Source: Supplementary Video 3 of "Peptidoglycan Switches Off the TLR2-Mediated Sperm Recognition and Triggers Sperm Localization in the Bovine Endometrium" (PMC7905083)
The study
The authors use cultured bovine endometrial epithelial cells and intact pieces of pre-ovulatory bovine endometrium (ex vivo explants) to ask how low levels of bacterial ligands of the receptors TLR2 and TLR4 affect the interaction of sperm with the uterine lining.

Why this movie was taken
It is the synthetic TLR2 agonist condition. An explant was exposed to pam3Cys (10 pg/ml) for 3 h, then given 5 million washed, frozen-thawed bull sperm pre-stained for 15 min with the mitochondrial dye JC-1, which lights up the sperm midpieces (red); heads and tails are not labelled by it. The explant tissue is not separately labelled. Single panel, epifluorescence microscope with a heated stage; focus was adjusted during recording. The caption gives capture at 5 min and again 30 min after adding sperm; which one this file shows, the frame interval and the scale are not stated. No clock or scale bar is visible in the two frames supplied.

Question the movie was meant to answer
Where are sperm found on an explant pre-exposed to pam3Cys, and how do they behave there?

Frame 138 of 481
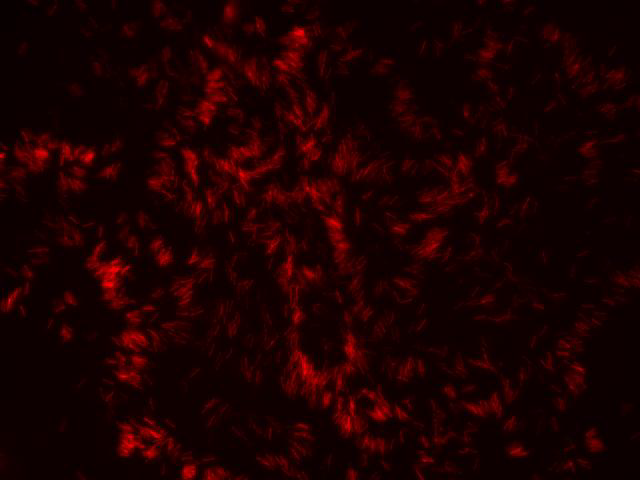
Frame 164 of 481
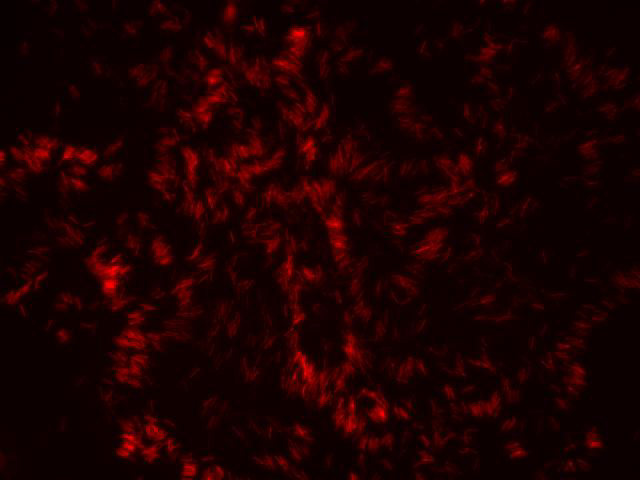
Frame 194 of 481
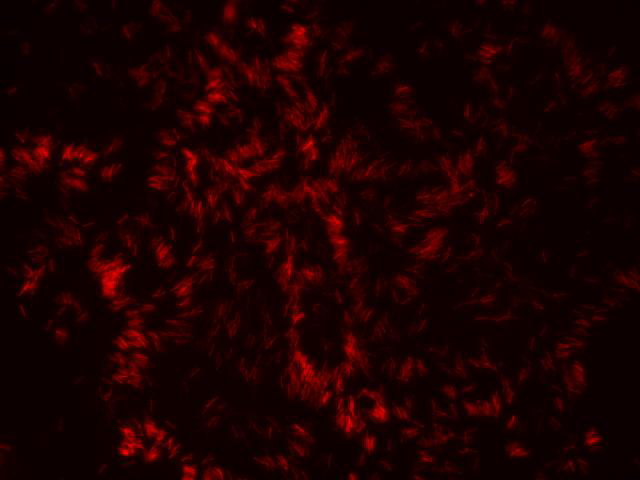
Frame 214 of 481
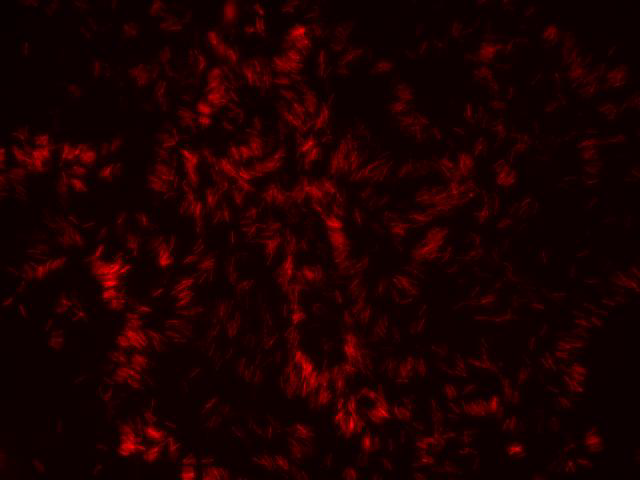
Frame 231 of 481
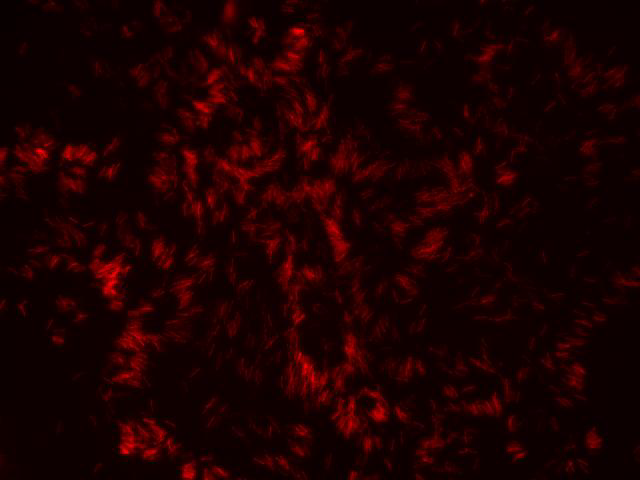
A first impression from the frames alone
A held clump of sperm detaches together and migrates as an aligned row, then breaks up beside a settled patch. Seen: a bright clump at the field's edge draws out into a file of slanted midpieces, leaves its site empty, travels about seven midpiece lengths and loosens into separate cells beside the left-hand patch. Pivoting around fixed heads cannot empty a site. The row covers about 0.06 midpiece lengths per frame, against 0.1-0.2 for single swimmers. Known: bull sperm form aligned dynamic clusters in viscoelastic fluid (PMC5466690, PMC9535079). Inference: sperm may relocate over endometrium as a group, so held clumps are not necessarily end points. The slow pace suggests drag from the surface, mucus or neighbours, or passive transport on a mucus strand.

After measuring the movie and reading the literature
Sperm clump moves as group, then resettles
In one of four films, a small clump of bull sperm on a piece of cow uterus lining left its place as a slow, reshaping row, let a lone sperm pass through it the other way, mixed with other sperm and, judging by the fluorescent signal, much of the mixture then joined a nearby held patch.

What cannot be tested comes first. Heads, tails and mucus are unlabelled, there are no beads or immotile sperm, and the frame rate is unknown. So whether these sperm were bound together, swam, or were partly carried is inference. This is one event in one of four movies.

The event itself is real. A clump of bull sperm at the left edge moves off as a group, and its starting site falls to about 1-2% of its early signal, while no separate bright site loses much more than half. The field does not drift, and a kymograph shows one continuous band of several strands. The group covers eight or nine midpiece lengths at about 0.86 pixels per frame.

The first account needs three changes. The clump creeps from the first frames and is cut by the field edge, so a held clump suddenly letting go is not shown. Its cells are only moderately aligned. And loosening is not the end: the row splits, remerges, splits again and mixes with resident cells. Between frames 261-360 and 441-480 the interior loses 19.4 thousand units of signal and the patch gains 20.6, with the enclosure almost unchanged; a strand can be followed into the patch base. Against a simple story of growth, the patch's top had been losing signal, so its net gain over the whole movie is only 5.4 thousand, and the arriving signal is row plus residents.

One lone sperm bears on mechanism. It comes from the patch side about three times faster than the group, meets the row, is traced backwards through it, and a lone cell leaves the tail. One midpiece beside the route never moves. Together these speak against moving tissue, a broad current or one rigid bundle. They do not exclude weak flow, a private mucus strand or small bound subgroups.

The ordinary explanation fits. Bull sperm in mucus-like fluid form unbound clusters that split, exchange members and swim more slowly than single cells, so the slow pace needs no extra drag. Head-to-head agglutination is the main rival. Rare moving groups are known in mouse uterus. What remains new is one case of such travel between a clump and a held patch on bovine endometrium.

The source paper gives clusters, beating tails and counts, not group travel. No other movie shows a second case, though Video 2 is too crowded to judge. Nothing here concerns the TLR2 ligand.

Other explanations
1. Physically bound cells (head-to-head agglutination, common in frozen-thawed bull semen and JC-1 bright; or debris): about 22%. For: compact start, slow pace. Against: stretches into a file, splits twice, remerges, lets a cell through. Bound subgroups are not excluded. Needs head label; cannot be run.
2. Passive carriage on a mucus strand or by ciliary or local flow: about 15%. For: creeping then accelerating motion, curved route, residents of the enclosure also shift, no immotile tracer. Against: 1 midpiece at (22,310) stays put and 1 cell goes the opposite way; neither is decisive, as an attached cell resists flow and a strong swimmer can oppose it.
3. Focus change, drift or different cells appearing in turn: about 3%. Against: continuous strands, no drift, origin uniquely emptied, enclosure signal conserved after bleach correction within about 8%.
4. Pivoting round fixed heads: excluded as the whole account, since the site empties and the group travels 8-9 midpiece lengths.

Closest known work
Nearest, PMC5466690 (opened): bull sperm in viscoelastic fluid swim in unbound, same-direction clusters of 2-16 that join, leave and split, slower than singles. Same group behaviour; it was in a chamber with polyacrylamide, without tissue, clump source or patch destination.
PMC9535079 (opened): clustering improves straightness and upstream swimming in a microchannel; predicts clustering in vivo, not shown on endometrium.
PMC7463926 (opened): bovine head-to-head agglutination, motile and JC-1 bright; the bound-cell rival.
PMC11584178 (opened): live mouse uterus, unidirectional clusters at the wall and three rare moving linked groups, not faster than singles; nearest tissue case, other species.
PMC8464547 (opened): mouse sperm clusters at the utero-tubal junction and in uterine crypts, in cleared tissue.
PMC10766357 (opened): same explant system, TLR2-activated sperm enter glands; no group travel in passages read.
PMC4876399 (abstract only): bull sperm follow corners and walls.
Left as new: one case of a group leaving a clump and apparently feeding a held patch on bovine endometrium.

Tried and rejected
Drift and splices tested: none; repeated frames: 68. Field-wide box nulls run for origin loss and patch gain. Bleach-corrected signal accounting run to test whether the patch gain was only internal shifting: the late gain matches interior loss, but the net gain over the movie is small. A clockwise circulation in the enclosure was considered because residents shift; not adopted, as one neighbour is still and one swimmer opposes, though weak flow stays possible. Exact cell count abandoned. Range maps that reveal the row in Video 3 and single tracks in Videos 1 and 4 found no second row. No conversion to micrometres per second, since rate and scale are unknown.

